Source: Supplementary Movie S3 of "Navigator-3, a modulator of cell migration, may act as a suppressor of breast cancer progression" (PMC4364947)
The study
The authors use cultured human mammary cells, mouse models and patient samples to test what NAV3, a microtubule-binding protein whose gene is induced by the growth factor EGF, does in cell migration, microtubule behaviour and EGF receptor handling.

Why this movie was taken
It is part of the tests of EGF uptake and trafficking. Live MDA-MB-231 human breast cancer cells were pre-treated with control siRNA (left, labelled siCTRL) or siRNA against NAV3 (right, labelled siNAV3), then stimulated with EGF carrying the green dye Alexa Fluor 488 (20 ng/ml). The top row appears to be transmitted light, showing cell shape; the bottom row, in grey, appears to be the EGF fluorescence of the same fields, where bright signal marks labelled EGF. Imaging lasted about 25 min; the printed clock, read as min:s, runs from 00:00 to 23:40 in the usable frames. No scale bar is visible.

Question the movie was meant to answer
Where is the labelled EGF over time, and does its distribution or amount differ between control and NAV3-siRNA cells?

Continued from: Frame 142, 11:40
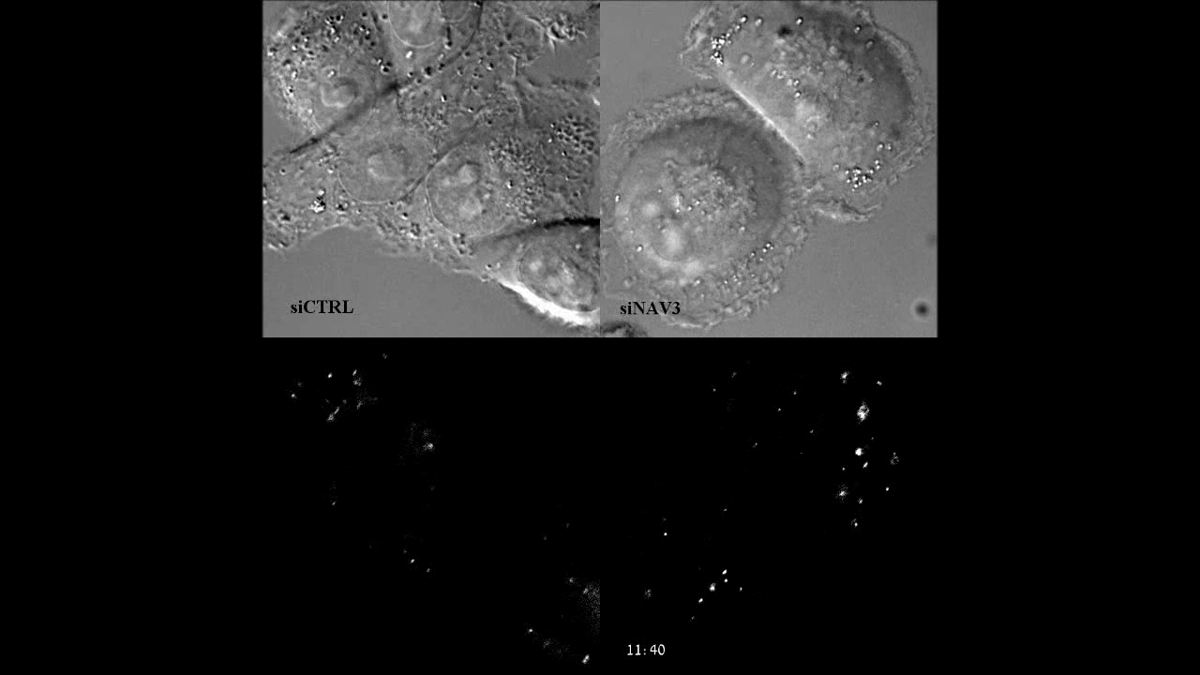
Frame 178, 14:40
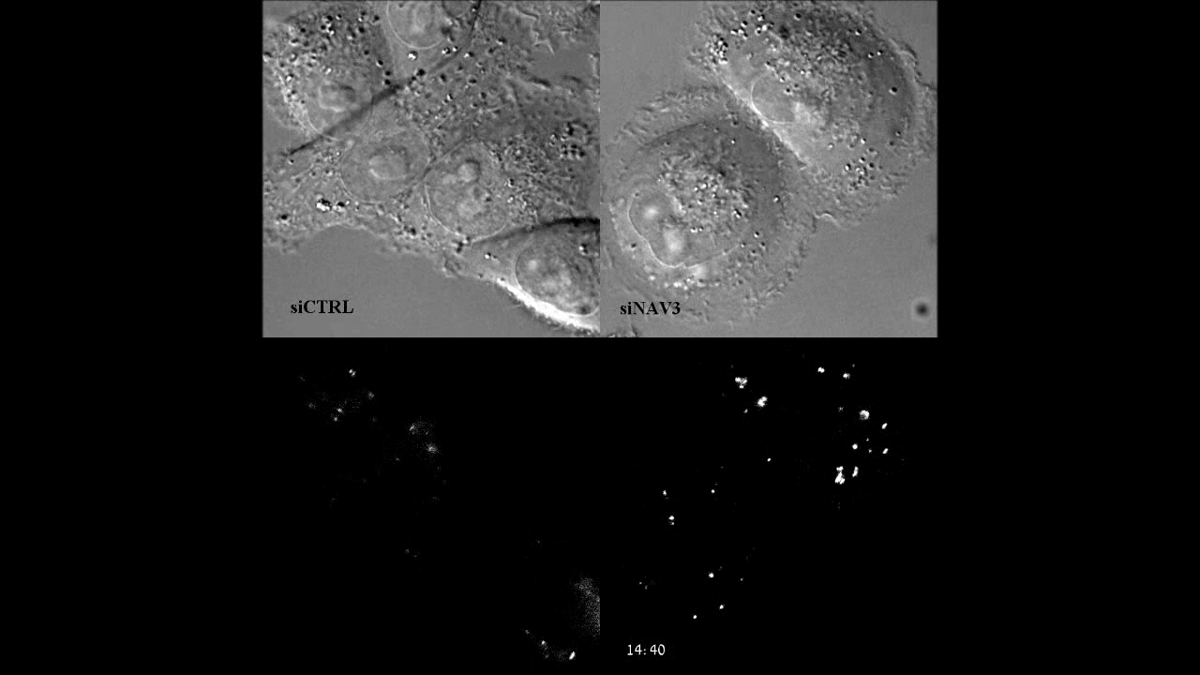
EGF in the upper NAV3-siRNA cell is now held in large internal clumps at several depths. Those near its granule-rich end and in the lower part of its far-side arc appear at 12:40, largely fade by 13:10 and return by 13:40, in step with the nuclear outlines sharpening and blurring. Carriers are unlikely to be lost and rebuilt that fast, so this is probably focus, and the outlines stay sharp from then on. The corner cluster nearly gone at 11:40 had therefore probably left the focal plane, not dispersed or recycled.

Comparing 12:40 with 13:40 to 14:40, when focus is similar, one granule-end clump creeps inward while its partner wanders, and the lower arc clump shifts slightly inward and breaks into smaller bodies. Late endosomes clustering and moving on microtubules would fit, though cytoplasmic flow is possible. In the lower cell, points beside the nucleus persist, consistent with perinuclear delivery.

The upper-left control cell's perinuclear EGF looks fainter by 14:40, but the patch beside the middle control nucleus brightens meanwhile and carriers along the lower-right cell's edge strengthen. General dye loss is therefore unlikely; movement, focus or degradation could explain the one fading cell. The brighter siNAV3 clumps remain suggestive only, as part of the change is focal.

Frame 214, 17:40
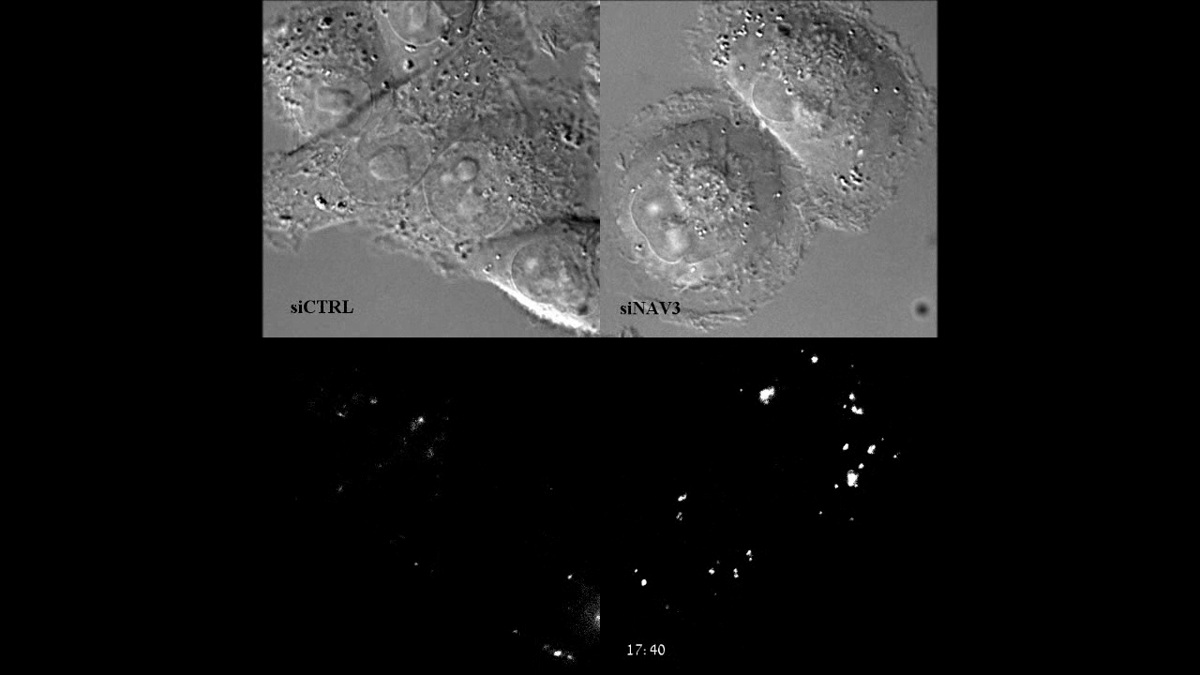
EGF carriers in the upper NAV3-siRNA cell are now coalescing into fewer, larger bodies. The two clumps at its granule-rich end close their gap from 15:00, touch as one elongated body by 15:20 to 15:40 and stay together as a compact clump through 17:40, mainly because the outer one moves in to meet the inner one. In other cells, early and late endosomes tether and fuse this way as cargo matures toward lysosomes, but tight clustering without fusion would look the same here. Carriers along the far side also rearrange: an elongated streak at 15:40 rounds up by 16:10, while the lower clump loosens and regathers.

In the lower siNAV3 cell, a spot near the nuclear edge strengthens from about 16:10, and long folds form along the lamella by 17:10, so ruffling has resumed after the subsidence I suggested earlier.

Control cells also concentrate EGF, more modestly. A bright, elongated body forms in the patch beside the middle nucleus, and carriers along the lower-right cell's edge crowd into a row, though the largest control clump still covers only about a quarter of the area of the siNAV3 one. Carrier encounters therefore continue in both conditions, but the images cannot say whether degradation is altered.

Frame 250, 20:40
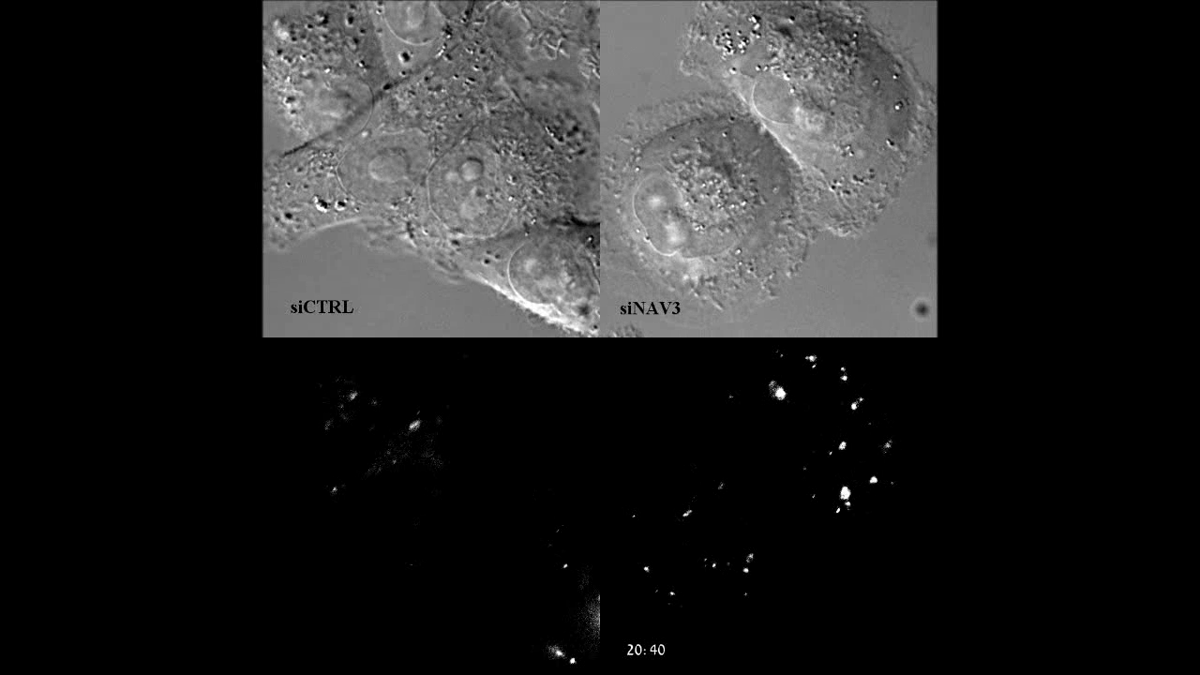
Carriers are being rearranged rather than steadily maturing into fewer bodies, and both conditions still hold EGF inside. In the upper NAV3-siRNA cell, the granule-end clump creeps inward, and from 19:40 it resolves into a bright body with a dimmer partner. That favours tethered or clustered endosomes over the complete fusion I raised earlier. The large far-side clump shifts a little inward while sliding along the arc, with small bodies beside it. Small spots inside the arc show for about a minute from 18:10, then fade without a clear run inward.

In the lower siNAV3 cell, the nuclear-edge spot and the pair in the granular region dim and become patchy while new faint points appear nearby. The nuclear outlines stay about as sharp, so no marked focal shift explains this; carriers may be moving through the thin focal plane, and ligand degradation cannot be inferred.

Control cells now show clustering too. The upper-left cell's perinuclear signal recovers by 19:00, so its fading at 14:40 was not ligand loss. Carriers at the lower-right cell's edge have gathered by 20:00 into a clump approaching the area of the largest siNAV3 one, though dimmer, and EGF spreads around the middle nucleus. Large clumps are therefore not unique to siNAV3 cells.

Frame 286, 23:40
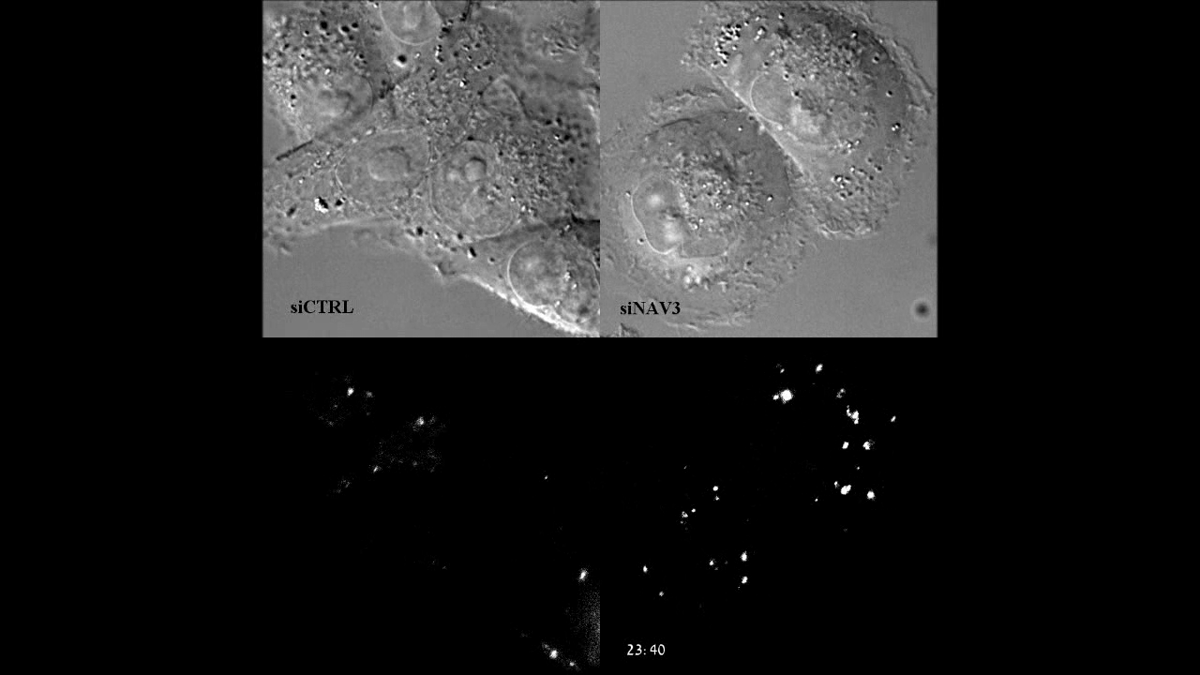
EGF carriers are still meeting and parting at this late stage, with little net maturation visible. In the upper NAV3-siRNA cell, one outer carrier moves inward from about 21:40 while its inner neighbour stays almost still. That separate movement fits microtubule transport better than collective drift, though individual tracks are short. A smaller carrier approaches the granule-end clump from 21:40 and meets it by 23:40. Small bodies join the large far-side clump by 22:10, and another begins to stand apart by 23:40. The granule-end clump briefly looks ring-like at 22:10, perhaps EGF around an enlarged endosome or vesicles clustered together.

In the lower siNAV3 cell, a pair of carriers nearly touches around 21:10 to 21:40, then separates, favouring transient tethering over fusion. Its nuclear-edge spot regains brightness, so the dimming I noted at 20:40 was not ligand loss.

In control, a carrier strengthens near the lower-right nucleus from 21:10, that cell's edge clump persists, and a fainter field of EGF lies along the border of the middle nucleus. Both conditions therefore retain internal EGF. The siNAV3 carriers look brighter on average and more numerous per cell, but few cells, unequal starting signal and unequal display leave altered uptake, recycling or degradation unresolved.

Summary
MDA-MB-231 cells capture labelled EGF on surface receptors, gather it into clusters and take it inside. At 00:00 EGF lines the margins of control and NAV3-siRNA cells, while their interiors are nearly empty. By 01:10 points form along the edges, as expected for coated pits or new endosomes. Internal points appear between 02:40 and 04:10 in both conditions, first near the nucleus of one control cell and inside the margin of the lower siNAV3 cell. Meanwhile the siNAV3 lamellae fold into thick ruffles, probably driven by EGF-stimulated actin assembly. In the upper siNAV3 cell dark vacuoles form beneath the ruffles from about 02:00, move inward and gain EGF from about 04:20, so macropinocytosis is a likely second route there.

By 08:40 carriers have left the far rim of the upper siNAV3 cell, and EGF has collected near control nuclei. Slow microtubule transport fits, although actin flow could contribute early on. From 14:40 to 23:40 carriers meet, cluster and sometimes separate, and both conditions still hold internal EGF. In other cells such endosomes either recycle receptors or mature toward lysosomes. This movie marks ligand only, so receptor activity and the carriers' identity and fate are unknown.

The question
Partly. The movie shows where EGF goes in both conditions: from the margins (00:00) to edge clusters (01:10), mixed edge and inner spots (05:40), then mostly internal carriers (14:40, 23:40). NAV3-siRNA cells therefore still internalise EGF and move it inward, with no obvious delay, assuming the knockdown worked.

Late in the movie the two siNAV3 cells hold about 15 bright carriers together, against about four in the whole control field, which contains more cells. This suggests more retained EGF per siNAV3 cell, but control cells also form a large clump by 20:00. Only two siNAV3 cells are seen, their starting signal was stronger, the two fields differ in background and probably display, and focus in the siNAV3 field jumps at 12:40 and 13:30. The movie cannot establish that NAV3 loss causes the difference, or separate greater binding or uptake from reduced recycling or degradation.

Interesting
1. In the upper siNAV3 cell, EGF clumps overlie dark vacuoles that arose beneath ruffles; at 11:40 EGF rings one. In EGF-treated A431 cells, ruffles close into macropinosomes (PMC9012786), so the same may happen here. The overlap is clear for several clumps, but entry by this route is not proved, since endosomes could dock on vacuoles later. Fluorescent dextran with labelled EGF, an actin reporter and vehicle-treated cells would test it.

2. The upper siNAV3 cell carries a stronger EGF rim than the lower at 00:00 to 01:10, and larger carriers later. Receptor number may set the later endosomal load. I am moderately confident of the difference, less of its cause, since focus contributes. Surface-receptor staining, z-stacks and knockdown measured cell by cell would help.

3. Late carriers touch without always merging: the granule-end clump resolves into two bodies by 19:40, and a pair in the lower cell separates after 21:40. Transient tethering is likely, but overlap at different depths is possible. Fast volumetric imaging with Rab5 and Rab7 markers, with and without nocodazole, would distinguish these.

